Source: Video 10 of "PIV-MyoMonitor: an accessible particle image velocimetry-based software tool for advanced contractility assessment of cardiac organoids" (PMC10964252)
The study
The authors present software that measures motion in videos of beating human iPSC-derived cardiac models by particle image velocimetry (tracking image patterns between consecutive frames).

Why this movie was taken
It applies the software to the single-cell model. Right: transmitted-light, unstained view of one hiPSC-derived cardiomyocyte, apparently untreated, plated at day 27 on a 10 kPa polyacrylamide gel with a Matrigel micropattern (7:1 aspect ratio) and cultured for 3 days. Left: the software's velocity trace (µm/s against time, no tick values). Red circles mark points the software assigned as contraction peaks, green as relaxation peaks, blue as start and end points. A green vertical bar marks the current time on the trace. Single cells were recorded at 150 frames per second; the playback speed and scale are not given.

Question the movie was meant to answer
How does the cell move over time, where in the cell is the movement, and how does it relate to the plotted trace?

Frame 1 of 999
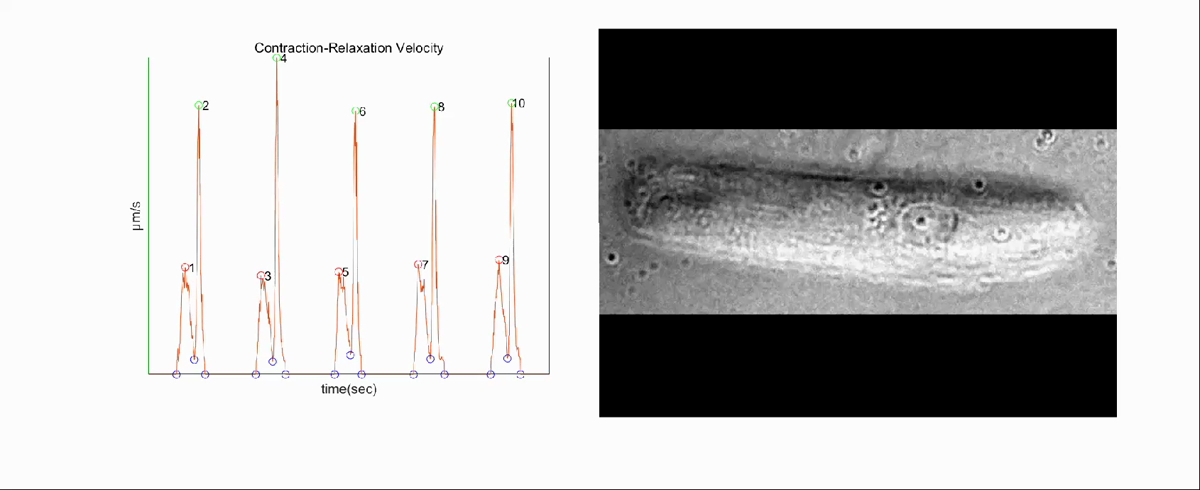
This is a single human iPSC-derived cardiomyocyte, held in an elongated, adult-like shape by a 7:1 Matrigel pattern on a gel about as stiff as healthy heart muscle; its visible outline is nearer 5:1, and cells on such patterns vary in aspect ratio (PMC11208611). An oval nucleus with a prominent nucleolus lies off-centre, with granules, probably organelles or lipid droplets, clustered beside it near mid-length. Fine streaks along the long axis suggest aligned myofibrils, though sarcomeres cannot be confirmed in this unstained view.

In cardiomyocytes generally, an action potential admits calcium, which triggers further release from the sarcoplasmic reticulum. Calcium binding to troponin lets myosin pull on actin, shortening the cell against its adhesions. Calcium removal then ends cross-bridge cycling, and stored elastic energy in titin and the gel helps re-lengthen the cell.

The recording asks where that shortening occurs and how fast. The full trace shows five regularly spaced beats, each a low, broad peak assigned to contraction followed by a taller, narrower one assigned to relaxation. Recoil faster than shortening is not a given: unpatterned single iPSC cardiomyocytes mostly took longer to relax than to contract (PMC3984432), but single sarcomeres in cells on patterned soft gels lengthened about a third faster than they shortened (PMC13574337). Because the plotted speed carries no direction, the cell's own movement must test those labels.

The time bar now stands at the trace's start, before the first beat, where speed is near zero. The cell is therefore probably at diastolic rest, and this extended outline is the reference length.

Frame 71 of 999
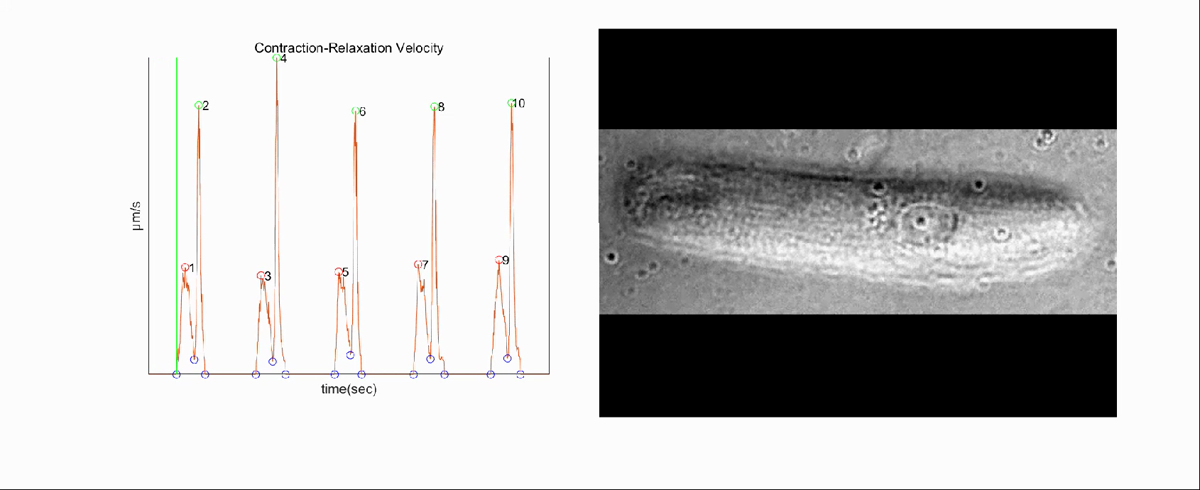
The cardiomyocyte stays in diastole, with its contractile machinery mechanically quiet: the nucleus, the granules beside it and both cell ends keep their positions, matching the flat trace. This supports the earlier reading that the extended outline is the resting length, and it shows no visible drift or creep that would add to the measured speed.

The time bar has now reached the software's start point for the first beat, yet no inward movement of the cell is clear, so any shortening is only beginning. Excitation generally precedes motion in cardiomyocytes, so an action potential and early calcium release may already be under way, invisible without a voltage or calcium dye. In hiPSC-derived cells, slow spontaneous depolarisation between beats often sets the rhythm, but this recording cannot distinguish that from external pacing. If each movie frame is one 150-per-second camera frame, the cell has rested for about half a second.

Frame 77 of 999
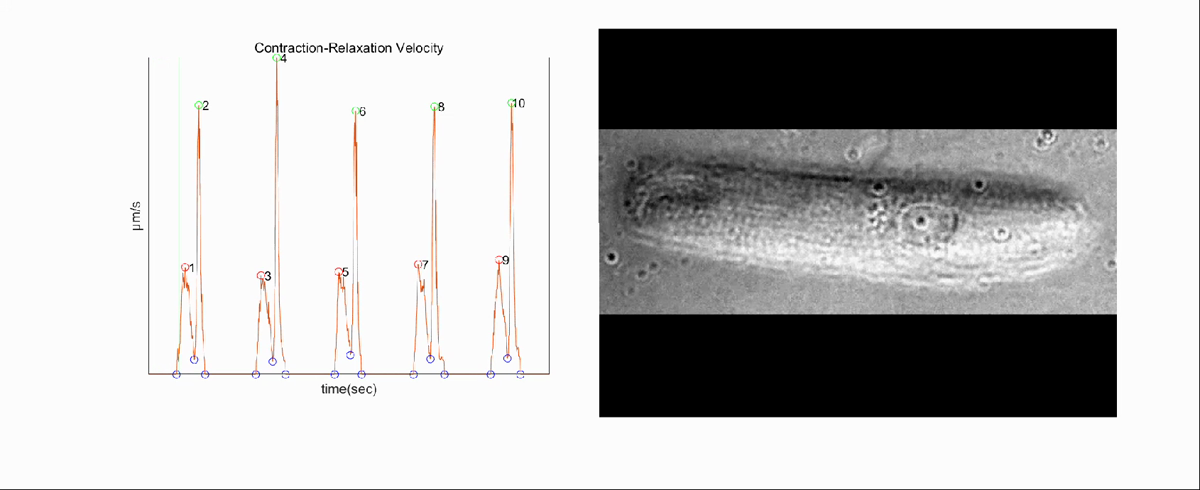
The cardiomyocyte is still at its diastolic length, on the very brink of contracting: both ends, the nucleus, the granules and the particles on the gel hold their places, with cell length unchanged to within about 0.1%. The far end shows no movement of its own, and its texture matches rest. The time bar has nevertheless moved onto the first peak's rising limb, so the plotted rise slightly anticipates visible shortening, perhaps because the trace is smoothed or joins sparse points.

Calcium has probably begun to reach troponin, and the first cross-bridges may be taking up slack in the myofibrils before the adhesions and gel yield. That would be silent here, because tension can build before length changes. If movie frames match camera frames, this interval lasted about 40 ms, within the range expected for electrical activation and calcium release to precede measurable shortening.

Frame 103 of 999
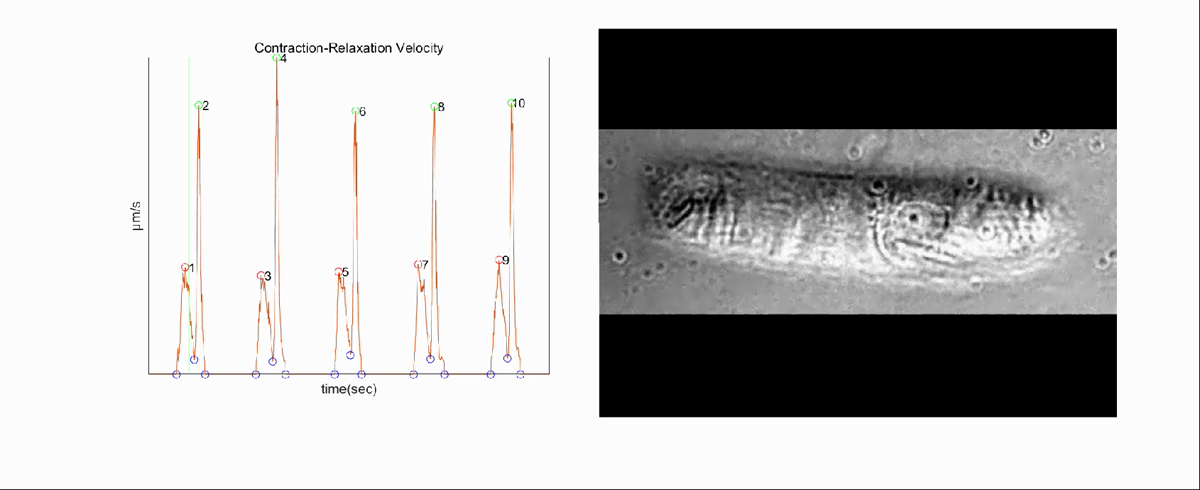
The cardiomyocyte is now in systolic shortening: both ends start inward together within a few frames of the last view and travel almost equally far, leaving the cell about 10% shorter than at rest. Granules beside the nucleus barely move, the nucleus shifts slightly toward mid-cell, and the nuclear-side tip moves much farther, so displacement accumulates outward from a nearly stationary middle. That is expected when sarcomeres in series shorten along the whole cell. The stretch between the granules and the nucleus shortens a few frames ahead of the outer parts, so activation or slack take-up is probably slightly earlier at mid-cell.

A particle just beyond the far end is drawn inward by about a third of the tip's travel, which suggests that the cell is pulling on the gel. Transverse ridges sharpen near both ends, and curved lines form around the nucleus, probably from surface buckling, thickening and myofibrils bending past the stiffer nucleus.

This inward motion confirms the first peak as contraction. The time bar is now on its falling limb: shortening is slowing, probably as elastic load rises, but no re-lengthening is visible.

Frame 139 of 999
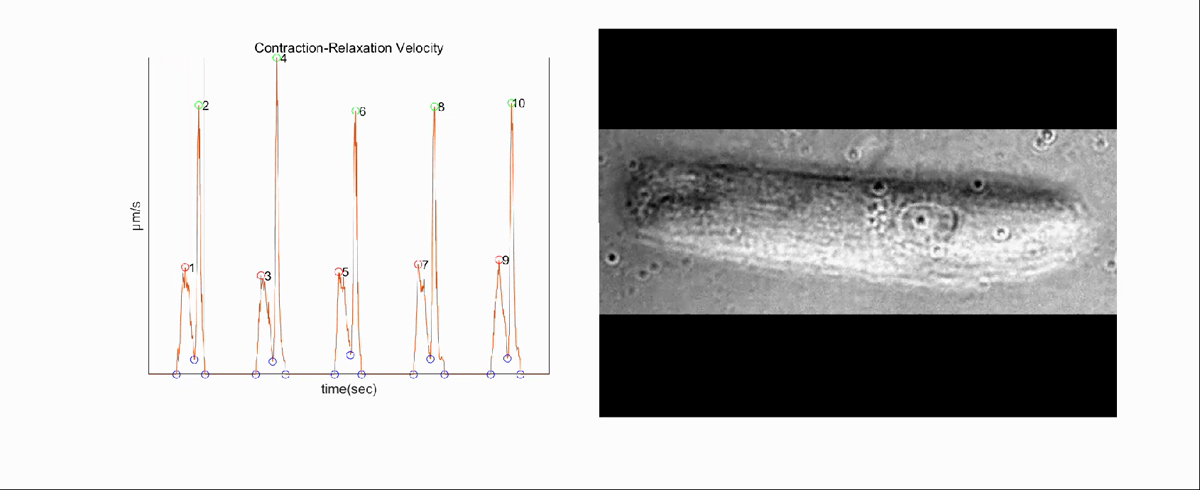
The cardiomyocyte finishes shortening, pauses briefly and then re-lengthens abruptly. For the first 14 frames both ends keep creeping inward, taking the cell from 10% to about 13% shorter than rest, while the ridges and folds sharpen. Length stays near that minimum for only about nine frames (60 ms if movie and camera frames match), in the valley between peaks, where force is probably balanced against the stretched gel and compressed cell interior as calcium is pumped away.

Release begins between the granules and the nucleus, then both ends move outward together. They are already about 40% of the way back, and moving fastest, when the time bar reaches the second peak; about 90% of the length has returned eight frames later. This confirms the second peak as relaxation, with the ends moving about twice as fast as they shortened.

In isolated myofibrils, force first falls slowly with sarcomeres isometric, then quickly after a few sarcomeres suddenly give (PMC7932984), which may explain the delay and the acceleration here. The particle beyond the far end also returns outward, consistent with elastic gel recoil. The trace exaggerates the difference between the two speeds, possibly because ridge texture vanishes so quickly, but the faster end movement is real.

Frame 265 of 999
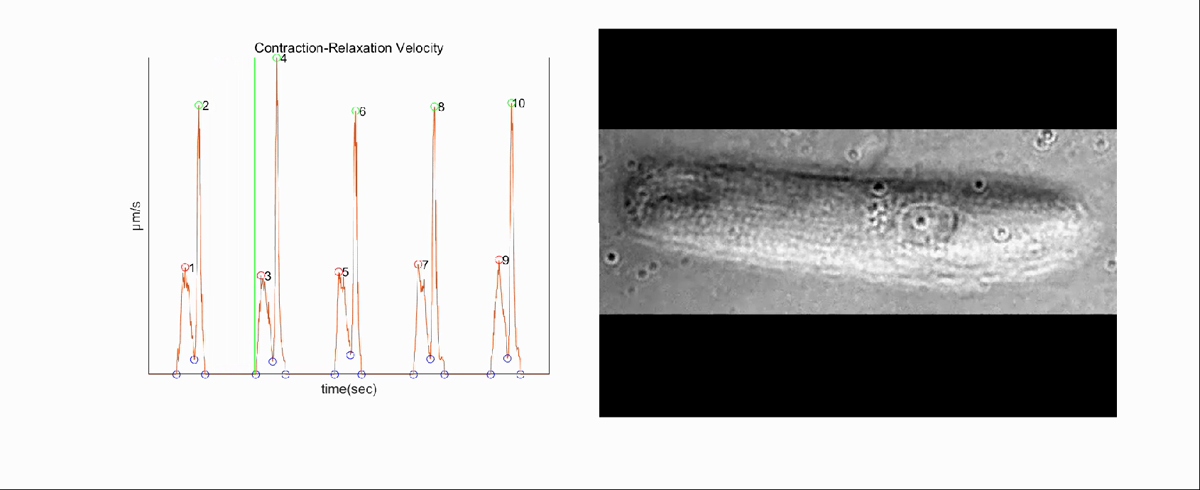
The cardiomyocyte has completed its recoil and spends almost the whole interval in diastole. A last residue of shortening, under 1% of cell length, creeps out over the first 20 to 30 frames; after that both ends, the nucleus and the granules beside it hold still while the trace stays flat. This is expected if most cross-bridges had already detached and slow viscous settling of cell and gel finished the return. The shortening left no lasting deformation.

This mechanical silence probably hides active recovery: SERCA refilling the sarcoplasmic reticulum, sodium-calcium exchange exporting calcium, and ion channels recovering for another action potential.

The time bar is reaching the second beat's start point, but no inward travel is visible yet. The two starts lie about 195 frames apart, roughly 1.3 s or 46 beats per minute if movie and camera frames match, with motion filling only about a third of the cycle. The regular rhythm still cannot separate spontaneous firing from pacing.

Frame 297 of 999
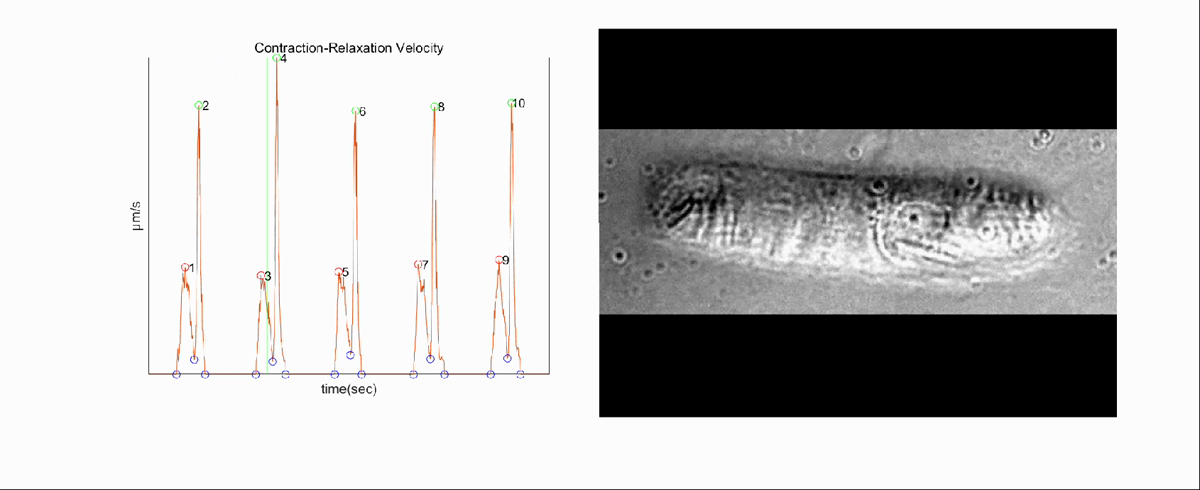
The cardiomyocyte has fired again and is well into its second systole, ending about a tenth shorter than at rest, close to the first beat's shortening at the same stage. No clear movement follows the software's start point for about six frames. The stretch between the granules and the nucleus shortens first, and both ends move inward within about two frames of each other, folds appearing beside the nucleus and at the far end before ridges sharpen at the nuclear-side tip.

The granules stay almost fixed, the nucleus moves slightly toward mid-cell, and a round body between nucleus and tip moves about twice as far. This again fits sarcomeres in series adding their shortening outward. Folds return at the same sites, probably because fixed myofibril paths and the stiffer nucleus guide buckling. The slight mid-cell lead also returns, so it is a repeated feature of this cell; earlier calcium release there, or softer loading, could explain it, but neither is visible.

The particle beyond the far end is drawn inward again, consistent with pull on the gel. The time bar is past the contraction peak, so shortening is slowing, probably as elastic load builds; no re-lengthening is visible.

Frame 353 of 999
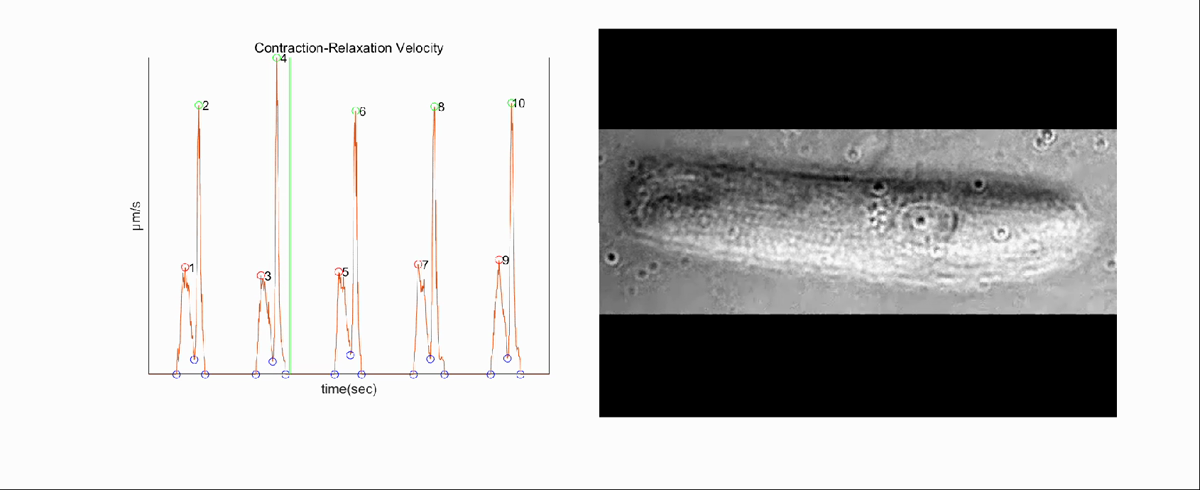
The cardiomyocyte finishes its second systole, releases and returns to diastole. It keeps shortening, ever more slowly, for the first 14 frames, from about 10% to 13%, then pauses for about nine frames while the tip ridges are sharpest and net movement nears zero. Recoil then comes quickly, beginning near the nucleus: over about nine frames (60 ms if movie and camera frames match), the nucleus and the round body beyond it cover about three-quarters of their return, and the rest follows in about ten more.

The ridges near the nuclear-side tip are gone slightly before the folds beside the nucleus, so the cytoplasm there probably unfolds late in this beat. The granules barely shift, and the particle beyond the far end moves back outward, again suggesting gel recoil.

The cell regains its resting shape and then holds still, with the time bar just past the end point. Peak 4 is clearly taller than peak 2, yet this beat's shortening and the ends' recoil speed match the first beat's within a few per cent. A texture-tracking effect in the trace is therefore likelier than a stronger contraction or a more synchronous release.

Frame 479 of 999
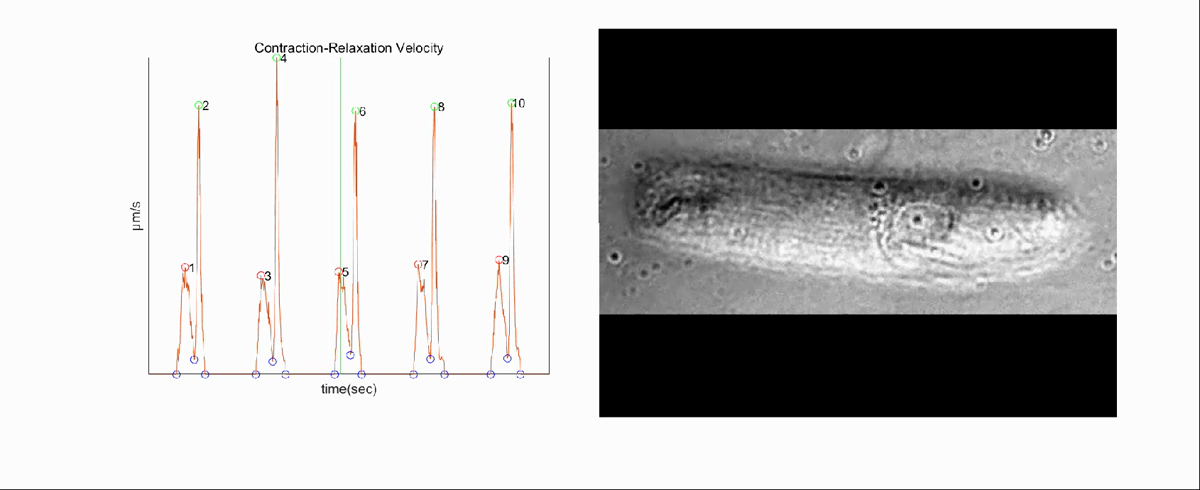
The cardiomyocyte stays in diastole for most of the interval, then fires a third time and is caught in mid-shortening. The nucleus, granules and both ends hold still for over 100 frames, so resting length returned fully after the second beat, including the tall release at peak 4. The third start point falls roughly 195 frames after the second, so the rhythm remains steady.

Within about 20 frames of rest, both ends have moved inward, apparently by only part of the shortening seen in earlier beats. The time bar is just past peak 5, so this peak marks the fastest shortening, not the shortest length; cross-bridges are probably cycling quickly while elastic load is still moderate.

Folds already curve strongly around the nucleus and at the far end, so buckling begins well before full shortening. The granules again stay still while the nucleus, and more so the round body beyond it, move inward. Particles beyond both ends also shift inward, suggesting traction on the gel at each tip.

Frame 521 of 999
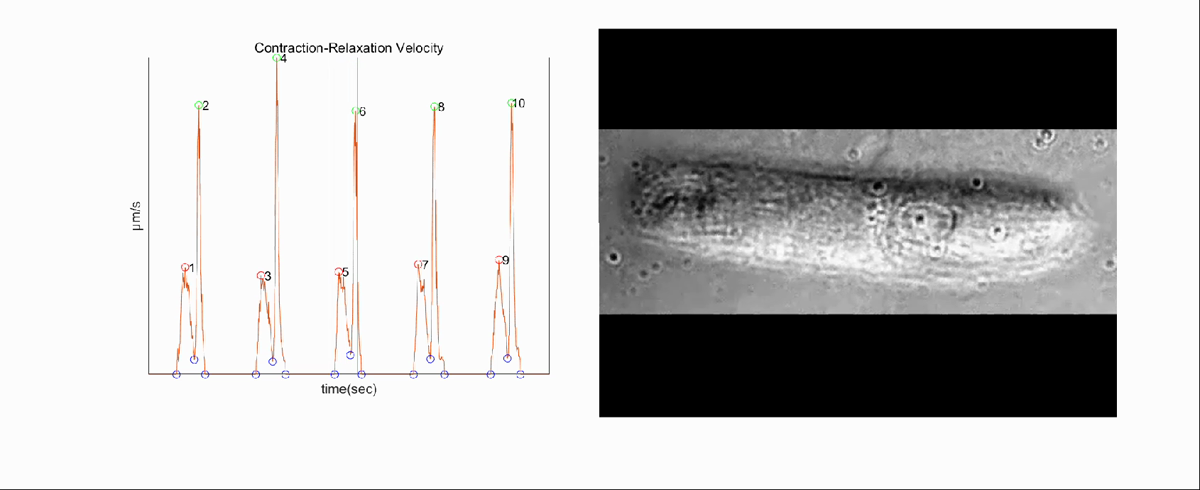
The cardiomyocyte completes its third shortening, holds it briefly and releases. After peak 5 it keeps shortening for about 26 frames while slowing, from about 4% to 13% of resting length, which confirms that peak as maximum speed rather than minimum length. Transverse ridges sharpen at both tips and spread into the far half, probably as the contracting interior compresses and buckles the surface.

Length then barely changes for about ten frames, through the valley, as cross-bridge force roughly balances elastic load. Recoil starts gradually, first between the granules and the nucleus and a few frames later toward both tips: the round body beyond the nucleus covers about a quarter of its return in six frames, and by now, after peak 6, about four-fifths. Calcium removal probably lets some cross-bridges detach first, after which the remaining overloaded sarcomeres yield quickly.

The round body and both ends move outward nearly twice as fast as they moved inward, so recoil really is faster; the trace's larger ratio probably includes a texture-tracking contribution. Ridges have largely vanished, though less completely at the far end, with faint folds beside the nucleus, and the cell is still about 2% short of resting length.

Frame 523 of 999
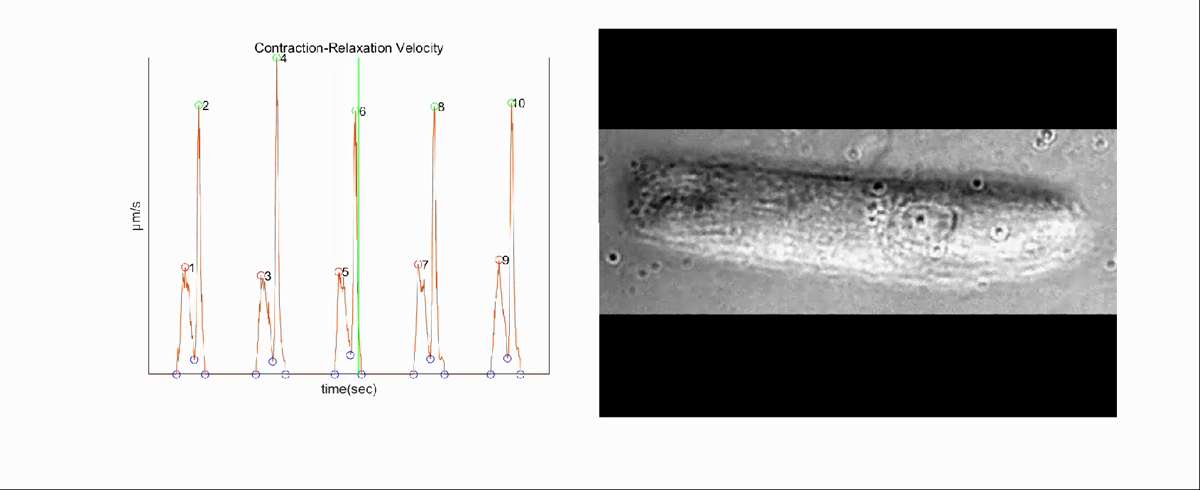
The cardiomyocyte is in the last, slowing part of its third recoil. Over these two frames (about 13 ms if movie and camera frames match), both tips move farther outward by similar amounts, the round body between nucleus and nuclear-side tip moves less, and the nucleus and its neighbouring granules barely move. Cell length rises from about 2.3% to 1.4% below rest, so lengthening is well below its peak rate yet still nearly as fast as the quickest shortening. It shows mainly toward the tips, where the changes of many sarcomeres in series add up.

The time bar is on the steep falling limb of peak 6, several frames before the software's end point, which agrees with motion dying away. Most cross-bridges have probably detached, and the elastic strain driving recoil in titin and the gel is nearly spent, with internal and surface friction damping what remains. The absence of visible overshoot fits a heavily damped return to resting length.

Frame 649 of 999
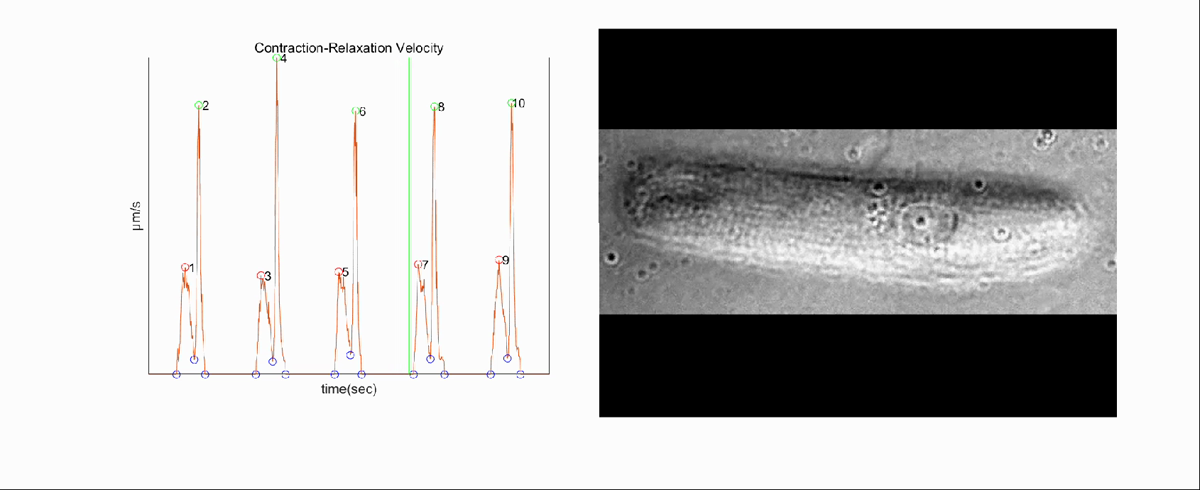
The cardiomyocyte finishes its third recoil and then rests in diastole for almost the whole interval. Within the first 20 frames (about 130 ms if movie and camera frames match), both tips and the round body beyond the nucleus make their last small outward steps, and the nucleus's oval outline stands clear of the curved folds. The buckling was therefore fully reversible. The folds beside the nucleus are back to rest within a few frames, while texture between the far end and mid-cell settles a little later.

From then on, the nucleus, granules, round body and both ends hold still for over 100 frames, matching the flat trace. Resting length has returned after a third beat, with no sign of accumulating contracture or slipping adhesions. Cytosolic calcium is probably low, with the sarcoplasmic reticulum reloading for the next release.

The time bar stands about a dozen frames short of the fourth start point, which keeps the spacing near 195 frames. The cell shows no early movement, so this is still true rest.

